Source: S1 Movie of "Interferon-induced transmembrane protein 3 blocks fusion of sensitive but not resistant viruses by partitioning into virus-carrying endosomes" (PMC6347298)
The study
The authors tag the interferon-induced membrane protein IFITM3 with fluorescent proteins and follow single viruses entering living human lung epithelial A549 cells, to learn how IFITM3 acts on virus entry and why some viruses resist it.

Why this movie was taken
It is the control for the single-virus lipid-mixing assay, in A549 cells carrying an empty vector (very low endogenous IFITM3, no fluorescent IFITM3). Infectious influenza A virus (A/PR/8/34, H1N1) carries two labels: AF647 on its surface proteins (shown red, the reference for tracking) and the lipid dye SP-DiI18 in its membrane (shown green), loaded so densely that it quenches itself; the dye brightens if it is diluted into another membrane. Viruses were bound in the cold, then warmed to 37°C. Z-stacks were taken about every 6-8 s for about 1 h (clock in frame, h:min:s). Single panel; the cells themselves are not labelled. Scale bar 4.5 µm. Part of the movie plays at 0.2x speed, and the authors added a white arrow.

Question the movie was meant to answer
How do the green and red signals of individual virus particles behave over time in control cells?

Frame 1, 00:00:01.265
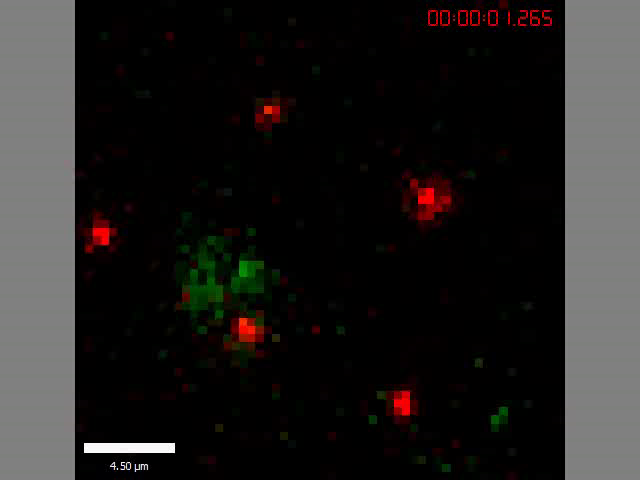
Influenza particles sit on or just inside unlabelled A549 lung cells, at the very start of entry. Each virion's envelope carries haemagglutinin, which binds sialic acid on the cell surface. From other work, the cell then takes the virus up by endocytosis, and as the endosome acidifies, haemagglutinin refolds and pulls the viral and endosomal membranes together. Once their outer leaflets merge, lipids flow between them; a pore must still open to release the viral genome.

The two labels separate these steps. AF647 on the surface proteins marks where a particle is, while crowded SP-DiI18 stays quenched until lipid mixing dilutes it into the endosomal membrane and it brightens. With almost no IFITM3 here, the movie asks what unhindered particles do. Dequenching alone would report lipid mixing, including hemifusion, but not pore opening.

About one second into the recording, five AF647-positive particles or small clusters stand apart. The dimmest also carries a faint DiI signal, as expected of a virus whose dye is packed in but still mostly quenched. The others show no clear DiI of their own, so their dye is either fully quenched or scarce. A diffuse DiI-channel patch beside the central particle lacks matching AF647, so it is probably cell autofluorescence or dye shed earlier, rather than fusion of a tracked virus.

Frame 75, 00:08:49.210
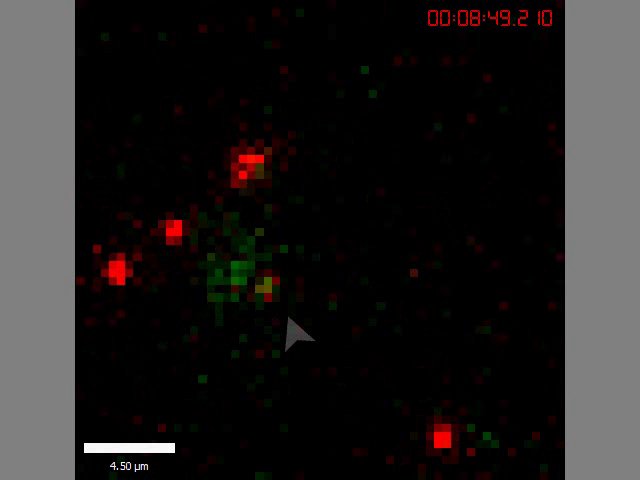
The A549 cell is now probably hauling virus-carrying endosomes in fast, reversing bursts, and particles gather around the patch with DiI-channel signal but no matching AF647. By about 3 min one particle has moved some 6 µm to the patch's other side. The faintly two-label particle leaves its place after 4:25 and a similar one is at the patch's edge by 4:43, about 7 µm away, so they are almost certainly the same; at roughly 0.4 µm/s, this suggests motor transport. After 7:19 another particle first runs more than 4 µm outward, reverses by 7:49, covers over 8 µm in 18 s and reaches the patch by 8:49. Dynein carrying endosomes along microtubules toward the perinuclear region would explain the inward runs, with kinesin behind the outward one.

The arrowed particle already carried some DiI before it moved. Its DiI now looks stronger relative to its AF647, but the signal is weak and overlaps the patch, so early lipid mixing needs a sustained rise in a clear area to confirm it. The other particles show almost no DiI, so their dye is still quenched or scarce.

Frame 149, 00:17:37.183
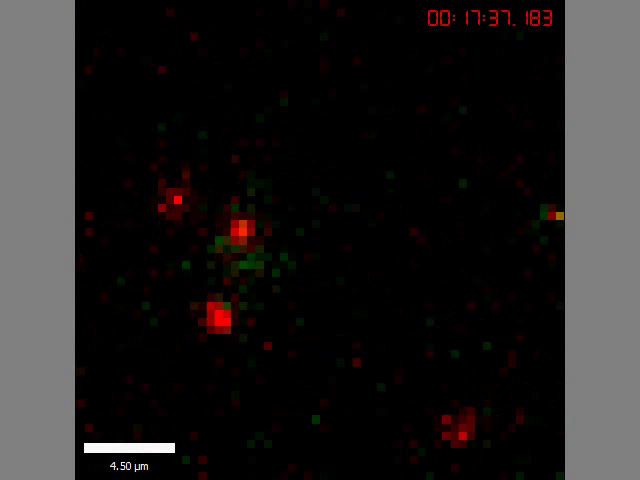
The arrowed virus is probably beginning to mix lipids slowly with its endosome while the cell carries it outward. Until about 13:13 its two-label spot stays in or beside the patch, where overlap confuses the reading. It then leaves in steps and can be followed almost view by view, wandering through a clear area and running outward to the field edge by 17:19, some 18 µm from where it left; it is out of view at 17:25-17:31 and back at the edge by 17:37. Motors, perhaps kinesin for the last stretch, are the likely cause.

Away from the patch its DiI is about two to three times its level in the first four minutes by 15 min, and about four times by 17 min. Its AF647 falls by roughly half over the same time, so focus cannot explain the gain. A slow, partial dequenching fits. The DiI stays punctate and with the AF647, suggesting the dye is confined to one compartment; pore opening remains unreported.

The outermost particle beside the patch glides about 4.5 µm into it between 13:25 and 14:31. Its apparent DiI there largely vanishes once it clears the patch, so that was overlap. The remaining particles stay AF647-dominated.

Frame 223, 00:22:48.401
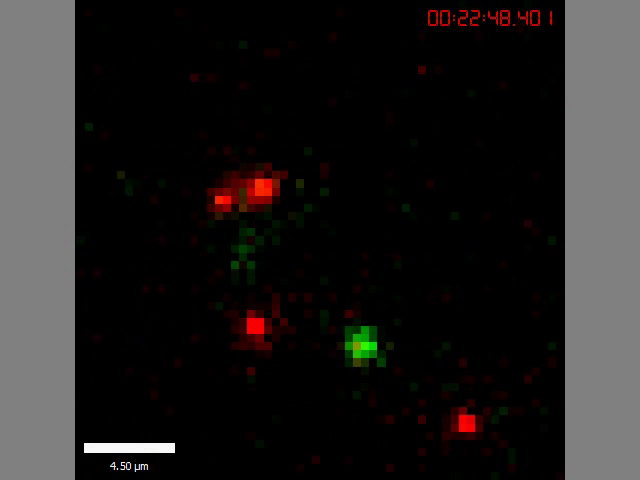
The tracked virus now moves from slow to strong lipid mixing with the membrane around it, probably that of an acidified endosome. The cell first brings it back about 12 µm from the field edge in roughly a minute around 18:01-19:01, a speed that suggests motor transport. Its DiI has about doubled between 17 and 21:30, with dips that may be focus. From 22:12 it climbs steeply, nearly doubling again by 22:48, while the spot also widens. Influx into a larger endosomal membrane would both widen and dequench the signal. AF647 is dim but remains with it. The DiI still stays in one spot, and pore opening remains unreported.

This steep phase extends the gradual rise seen before 17:37, so that earlier gain was probably the first leak of dye. From other work, slow dequenching of influenza in A549 cells is typical and completion within seconds is uncommon (PMC3974867).

Between 22:30 and 22:48 the brightening spot moves about 4 µm, at least 0.2 µm/s, so probably motors still haul the endosome along microtubules. The neighbouring particles also move, three of them gathering near the patch before one leaves, but remain AF647-dominated.

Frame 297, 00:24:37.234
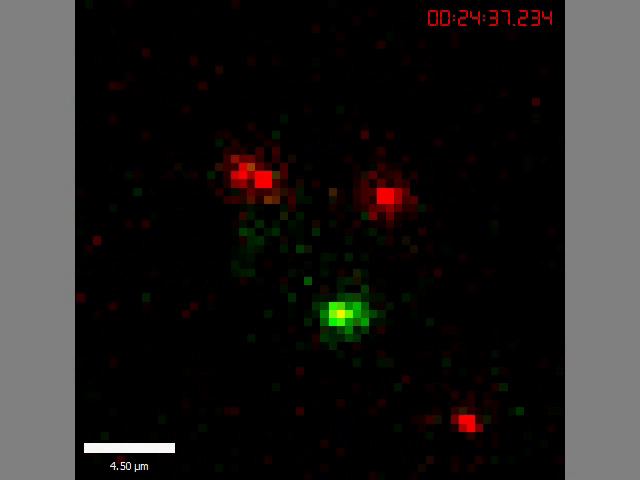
The virus goes on mixing lipids: its DiI keeps brightening, so dye is still spreading into the compartment around it. From 22:48 to 24:37 the signal rises by a further half or more and the spot widens, which meets the test of a sustained rise. The target could be the endosome's limiting membrane or vesicles inside it. AF647 flickers from view to view, low at 23:24 and 23:42 but clear at 23:30, with no lasting loss, and sits in the centre of a wider DiI spot. That fits lipid spreading further than glycoprotein, although blur of a very bright signal could also widen it. Hemifusion and full fusion remain indistinguishable.

The endosome shuttles 2-4 µm at a time, reversing direction and ending about 2 µm from its start, as expected from opposing dynein and kinesin. Another virus first drifts to the patch, then runs about 7 µm away after 24:01 while staying AF647-dominated. Long-range transport is therefore not enough to make DiI brighten. The paired particles and the nearly immobile outlying one also stay AF647-dominated.

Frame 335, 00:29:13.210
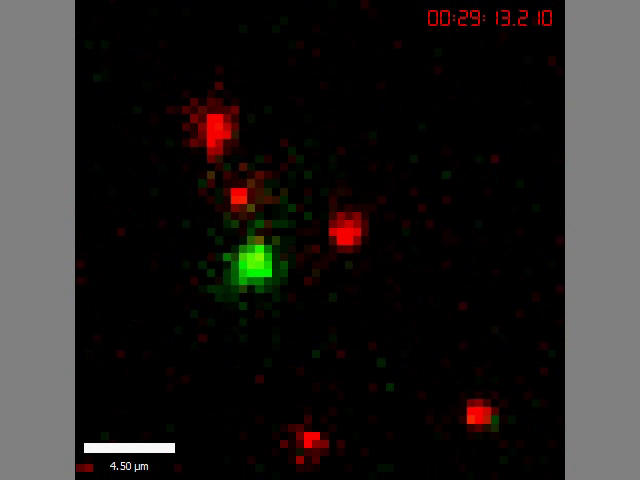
Dequenching runs to completion while the cell probably hauls the lipid-mixed endosome back toward the patch. Its DiI rises until about 26 min, to more than three times its level at 22:06, then stays roughly level to 29:13, so dye influx has largely finished and little seems to be lost to other membranes. Its brightest part saturates, so a small later rise could be hidden. The weak AF647 core flickers but holds the same average level, so viral protein probably stays in the compartment; this does not report a pore.

The endosome moves away from the patch until 26:13, lingers, then reverses and covers nearly 8 µm in 18 s after 27:07, about 0.4 µm/s, before slowing at the patch's edge. Opposing motors on microtubules remain the likely cause.

Around 26:55 it touches an AF647-dominated particle, but by 27:37 they have separated and that particle gains no sustained DiI. Their compartments therefore probably passed without fusing. The former pair also separates, nears again and parts, and another particle enters the field by 25:43. All these remain AF647-dominated.

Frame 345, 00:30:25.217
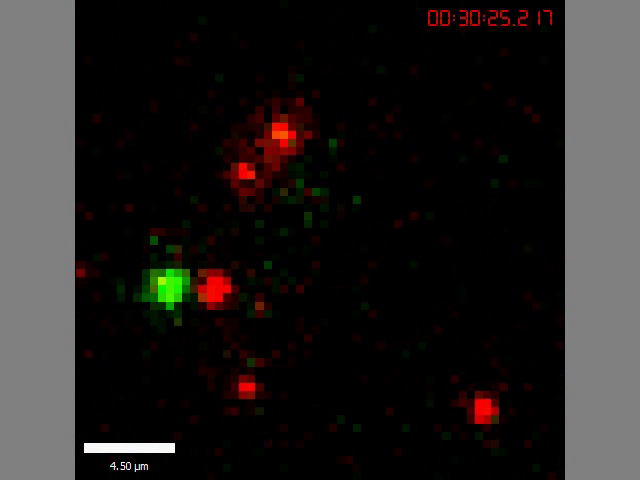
The lipid-mixed endosome leaves the patch again, and a second virus-carrying compartment passes very close without acquiring its dye. A neighbouring AF647-dominated virus, probably the one that had been approaching the patch, lies against the DiI-bright endosome by 29:49 and overlaps it at 30:01. Six seconds later they lie side by side, and by 30:25 they are about 2 µm apart, the second virus still AF647-dominated. The mixed colour was therefore overlap, and the two membranes probably stayed separate, as in the earlier encounter.

The endosome covers about 1.7 µm between 30:01 and 30:07, then slows. The second virus follows in the same direction with a lag, perhaps along a shared microtubule track. Clear of the patch, the endosome keeps a compact, strong DiI signal over 8 min after it widened, so little dye seems to leave it.

The upper two viruses merge in projection and part again; they, the lower wandering virus and the nearly immobile outlying one remain AF647-dominated, with no sign of lipid mixing.

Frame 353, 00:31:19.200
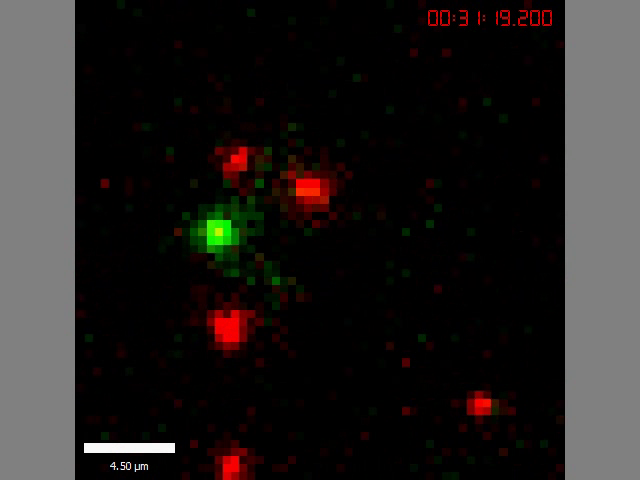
The cell now sends the lipid-mixed endosome and the virus that had trailed it in opposite directions. Both move little until 30:49. The endosome then covers about 3.5 µm in 24 s back to the patch's edge, while its former neighbour moves about 2 µm the other way by 31:01 and stays AF647-dominated. This weakens my shared-track idea: opposing motors could separate them on one microtubule, but independent tracks fit equally well. The endosome's DiI remains strong around a compact AF647 core, so dye and viral glycoprotein are still travelling together about 9 min after the signal widened.

The lower virus makes the fastest run, about 4.5 µm in 18 s to the field edge. At roughly 0.25 µm/s and in a consistent direction, this suggests motor transport.

The upper pair separates to nearly 4 µm, so they were probably in different compartments. One carries weak DiI along with it, probably residual fluorescence of quenched dye, since it shows no sustained rise. The outlying virus remains nearly immobile and AF647-dominated.

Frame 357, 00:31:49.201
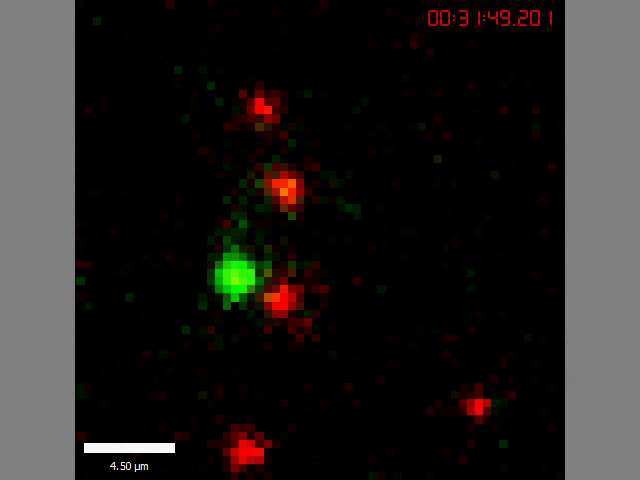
The endosome carrying the lipid-mixed virus reverses direction again and passes close to a neighbour without any clear sign of sharing its dye. Between 31:19 and 31:25 the trailing virus turns back and runs about 2.3 µm toward the endosome (nearly 0.4 µm/s, probably motor-driven). By 31:37 it has stepped aside and it then barely moves. The endosome first backs away about 1 µm, then travels nearly 3 µm in 12 s to that virus's side. At both approaches their signals touch at the rims but the virus stays AF647-dominated, so the compartments probably remain separate. DiI stays strong and punctate, about 9.5 min after it widened.

In the brighter upper virus, the weak DiI becomes slightly clearer from 31:37 to 31:49, but only to the level it already showed at 31:01 before dipping. This is fluctuation of a little quenched dye, perhaps with some patch overlap, rather than lipid mixing, which would need a larger, sustained rise. The other upper virus moves off nearly 3 µm; the outlying one remains nearly immobile.

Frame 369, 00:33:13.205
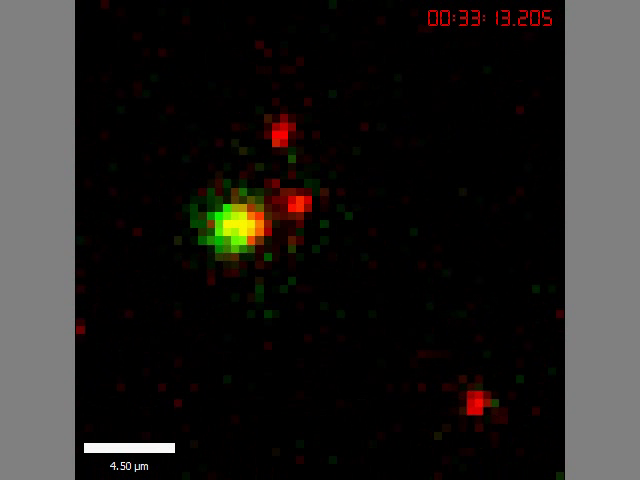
The cell gathers several virus-carrying compartments around the lipid-mixed endosome, and at least one virus now coincides with it. Its lower neighbour first sits 3-4 µm away, then closes to under 2 µm by 32:49 and lies against the endosome at 33:01 as both move toward the upper viruses. By 33:13 this neighbour is no longer separate, and strong AF647 overlaps the DiI, slightly offset. The DiI rim persists, so this is probably overlap or perhaps docking. Endosome-endosome fusion would require the signals to keep moving together, and would not itself show that the second virus had mixed lipids.

The brighter upper "virus" of earlier notes was probably two: it elongates at 32:19 and splits into spots nearly 2 µm apart by 32:49. Both carry only weak DiI, arguing against strong dequenching. One touches the endosome at 33:01 and probably joins the overlap. The lower wandering virus makes a roughly 3 µm excursion, reverses and leaves the field; the outlying virus stays AF647-dominated and nearly still.

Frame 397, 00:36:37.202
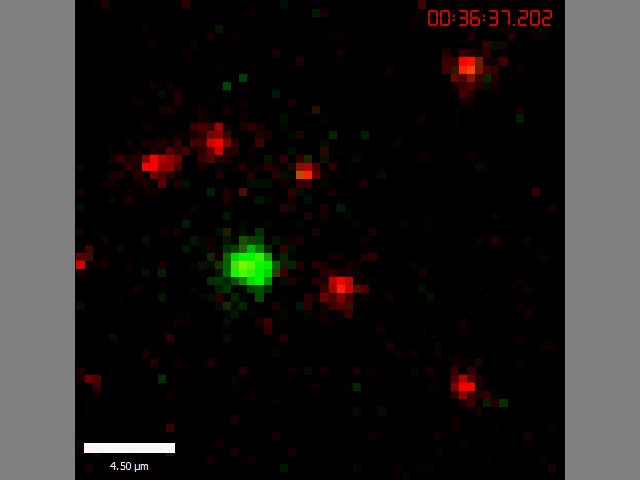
The lipid-mixed endosome and the virus that coincided with it now separate, so the overlap at 33:13 was a close encounter or brief docking, not lasting endosome fusion. Their signals are side by side at 33:49 and just over 2 µm apart at 34:19. An AF647 particle lies against the endosome again at 34:55, then parts by 35:31 without keeping DiI. The other neighbours also disperse AF647-dominated; one weakly two-label spot probably carries residual quenched dye.

The endosome now only creeps, about 3 µm over the last 2.3 min, which suggests less sustained motor transport. Its DiI stays strong and punctate 14.5 min after widening, with no sign of decay. Once the neighbours clear, its weak AF647 core is at the same average level as several minutes earlier, so viral protein has not been lost or visibly spread; this leaves pore opening unreported.

The outlying virus dims, then recovers in place, probably a focus change. Another bright AF647 virus enters from the upper edge after 36:01. It carries a weak DiI signal, stronger than most of its neighbours, so it probably holds quenched dye that could still report lipid mixing.

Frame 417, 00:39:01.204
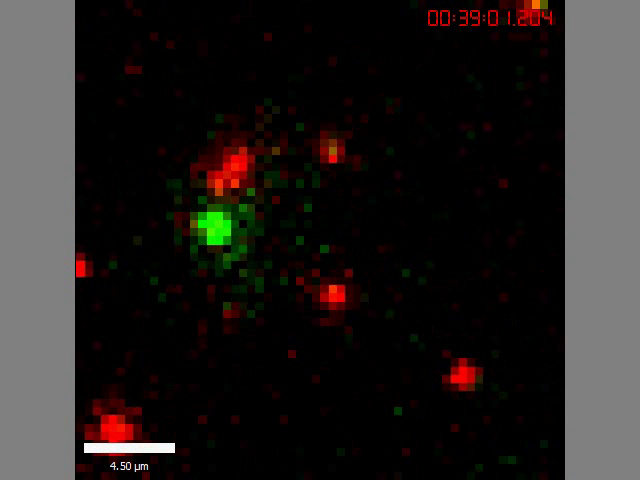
The lipid-mixed endosome resumes directed movement while two other virus-carrying compartments converge beside it. It wanders about 1 µm at a time until 38:13, reverses, then runs roughly 3 µm between 38:37 and 39:01. Motors therefore still engage it, and its earlier creeping was a pause rather than a lasting loss of transport. The upper pair closes from about 3 µm apart to an elongated, overlapping AF647 signal, perhaps because shared tracks bring the endosomes together. They could be docking, but lasting joint movement would be needed to infer fusion.

DiI remains strong nearly 17 min after it widened, so the dye is largely retained, and the weak AF647 core persists on average.

The lower neighbour comes within 3 µm of the endosome, then separates without gaining sustained DiI. A brighter AF647 particle enters from below by about 37:19; it and the nearly still outlying virus remain AF647-dominated.

The weakly two-label virus near the upper edge stays in view until 37:25 without brightening steadily. At 39:01 a two-label virus, perhaps the same one, appears at that edge with a higher share of DiI, but one view cannot show whether it is dequenching.

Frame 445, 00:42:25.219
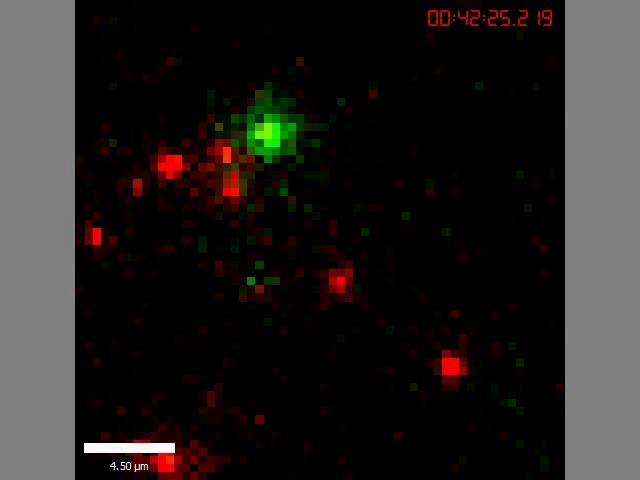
The cell holds the lipid-mixed endosome almost in place for more than two minutes, then moves it quickly again. After shifting about 2 µm by 39:37 it barely moves until 42:13, then travels nearly 5 µm in 12 s, about 0.4 µm/s, past its upper neighbours, probably as motors regain the upper hand over tethering or opposing pull. Its DiI dims by roughly a quarter and looks more diffuse from 40:43, then is compact with a halo at 42:25. The halo travels with it, so focus is likelier than dye loss. Its weak AF647 core stays with it.

At the upper field edge a second virus carries both labels between 39:01 and 39:31. Its DiI, highest at 39:13, is nearly as strong there as the tracked virus's was before its steep rise, but it leaves view by 39:37. Early lipid mixing is possible; the glimpse is too short to show a rise.

The upper pair that overlapped at 39:01 splits, meets again at 40:43 and parts by 41:19, so lasting endosome fusion is unlikely. One neighbour touches the DiI-bright endosome at 40:07, and another shows weak DiI around 41:49, but neither brightens lastingly. The other viruses remain AF647-dominated.

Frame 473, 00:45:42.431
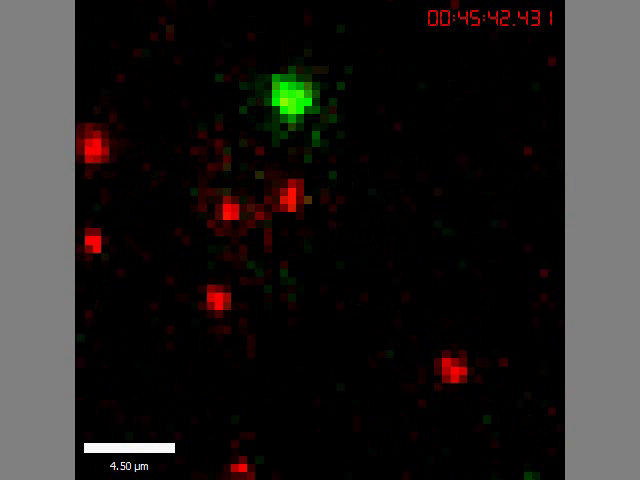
The lipid-mixed endosome mostly idles, drifting only about 2 µm in over three minutes, so tethering or balanced motors probably hold it after its fast run. Its DiI regains its earlier brightness and stays confined nearly 24 min after it widened, so the previous dimming was not loss of dye. The weak AF647 core changes little.

One neighbouring virus stays close behind the endosome until 43:25, less than 2 µm away, yet by 44:00 lies about 4 µm off. It and its partner show a weak DiI tinge that fades rather than builds, arguing against dye transfer or lipid mixing.

Other compartments remain mobile. Two bright AF647 particles lie at the lower side at 43:01 and both are gone 6 s later; leaving the focal range together is likelier than transport. The lower wandering virus probably runs about 4 µm between 45:06 and 45:24, although another particle could have replaced it. Two viruses, the outlying one and one at the opposite edge, barely move. All stay AF647-dominated.

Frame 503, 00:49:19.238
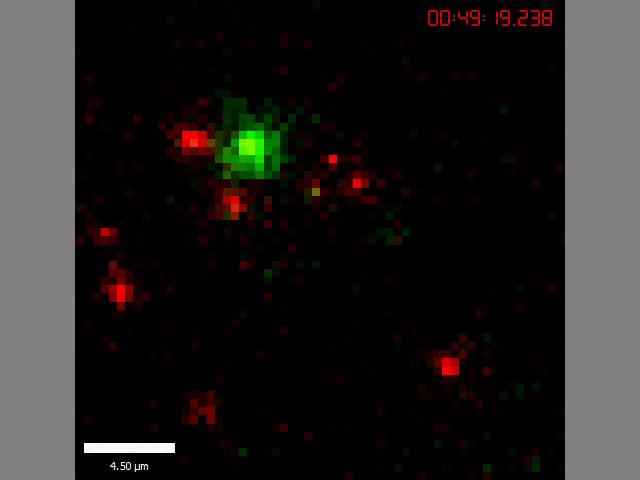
The lipid-mixed endosome moves in short runs separated by pauses, and ends its last one among other virus-carrying compartments without clearly sharing its dye. It shifts 1-2 µm one way and then back to lie about 2 µm from its start by 46:55, wanders again, then runs about 3 µm back toward its neighbours between 48:07 and 48:43 and stops, as expected if motors engage intermittently against tethers. DiI remains strong 27 min after it widened. The broader, softer halo at 49:19 could be focus, motion or patch overlap, so it need not mean dye is escaping. The weak AF647 core stays with it, so viral protein was not lost.

By 49:19 an AF647-dominated virus comes within about 3 µm, close to the DiI halo, after a run of nearly 4 µm in 18 s from the side, but its core stays distinct. One upper virus elongates at 48:07 and resolves into separate faint spots, so it probably comprised several particles. The lower virus roams and dims; the outlying one stays put. None shows sustained DiI brightening, so lipid mixing remains clear in only one tracked virus.

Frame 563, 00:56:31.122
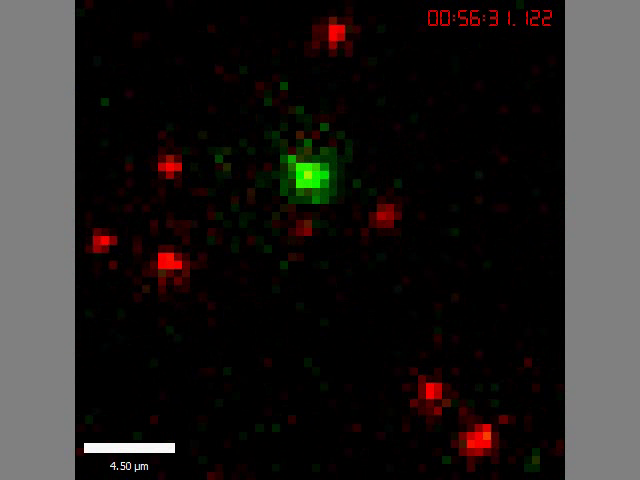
The cell makes the lipid-mixed endosome highly mobile, sending it out and back on the longest runs for some time. After small shifts it travels about 8 µm between 52:37 and 53:13, pauses, and returns about 8 µm to the other side between 53:31 and 54:01, near 0.3 µm/s. A third run carries it about 6 µm in 30 s after 55:49. Speed, distance and reversal point to opposing motors on microtubules. Its DiI is narrower and about a fifth weaker around 54:30-56:31, probably from focus or endosome shape. Strong signal some 34 min after widening means the dye is largely retained. The weak AF647 core still says nothing about a pore.

The virus beside it at 49:19 has parted by 50:31. Another meets the DiI rim at 51:43 with a slight DiI tinge, but at 52:55 the likely match is nearly 4 µm away with no lasting gain, arguing against dye transfer.

New AF647 particles come and go, and the outlying virus, if still the same one, finally shifts about 2 µm. All remain AF647-dominated, so even with little IFITM3 only one tracked virus shows clear lipid mixing so far.

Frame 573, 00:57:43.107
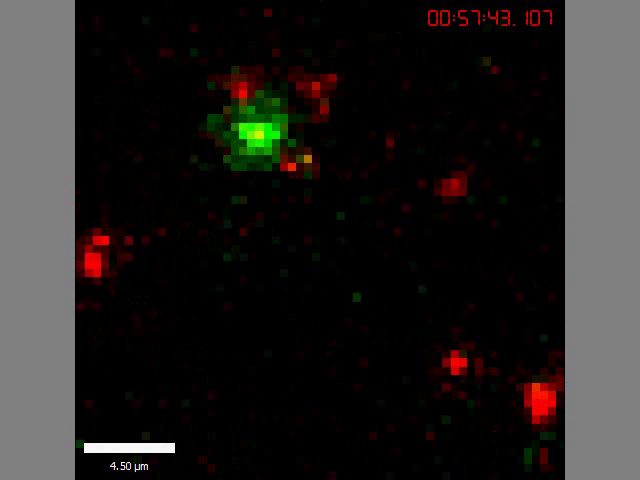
The cell carries the lipid-mixed endosome quickly toward two other virus-carrying compartments, then slows it among them. The endosome barely moves until 56:55, covers about 4.3 µm by 57:07 (at least 0.35 µm/s, so probably motor-driven), and then drifts only 1-2 µm. One AF647-dominated virus had already run about 5 µm toward this area by 56:55, much of it in a 6 s burst, so shared tracks may explain why they converge.

At 57:25 AF647 overlaps the endosome's rim and looks two-labelled, but by 57:31 it is distinct again and still AF647-dominated. As in earlier encounters, contact leads to no clear dye transfer. A two-label speck at the opposite rim at 57:43 is too brief and weak to count as lipid mixing.

DiI stays confined about 35 min after it widened. Elsewhere, two viruses draw together from over 3 µm apart to about 1 µm, while another pair spreads apart. None shows sustained DiI brightening.

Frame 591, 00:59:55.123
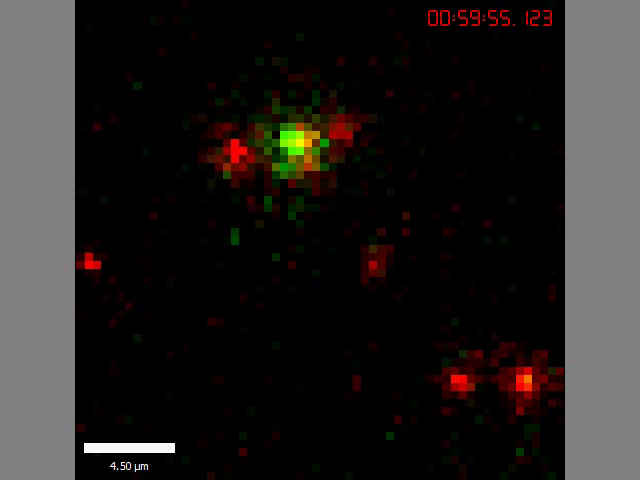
The cell gathers virus-carrying compartments around the lipid-mixed endosome, which stays close to one site, shifting only 1-2 µm between views. Meanwhile an AF647-dominated virus separates from its partner and travels nearly 9 µm in about two minutes, in bursts and pauses, to within 3 µm of it; intermittent motor transport is likely. Another neighbour probably crosses to the endosome's far side and joins the AF647 cluster there by 59:31. A fainter virus appears to run about 8 µm and then turn back, unless another replaced it.

The two-label speck at 57:43 was not as brief as I suggested: similar signal hugs the same rim through most views to 59:13. A virus may be docked there, but overlap with the endosome's dye prevents calling lipid mixing. The mixed signal at 59:55 is equally ambiguous.

DiI remains concentrated nearly 38 min after widening. No separate virus shows sustained brightening, so over this hour only one tracked virus clearly mixed lipids; whether its pore opened remains unknown.

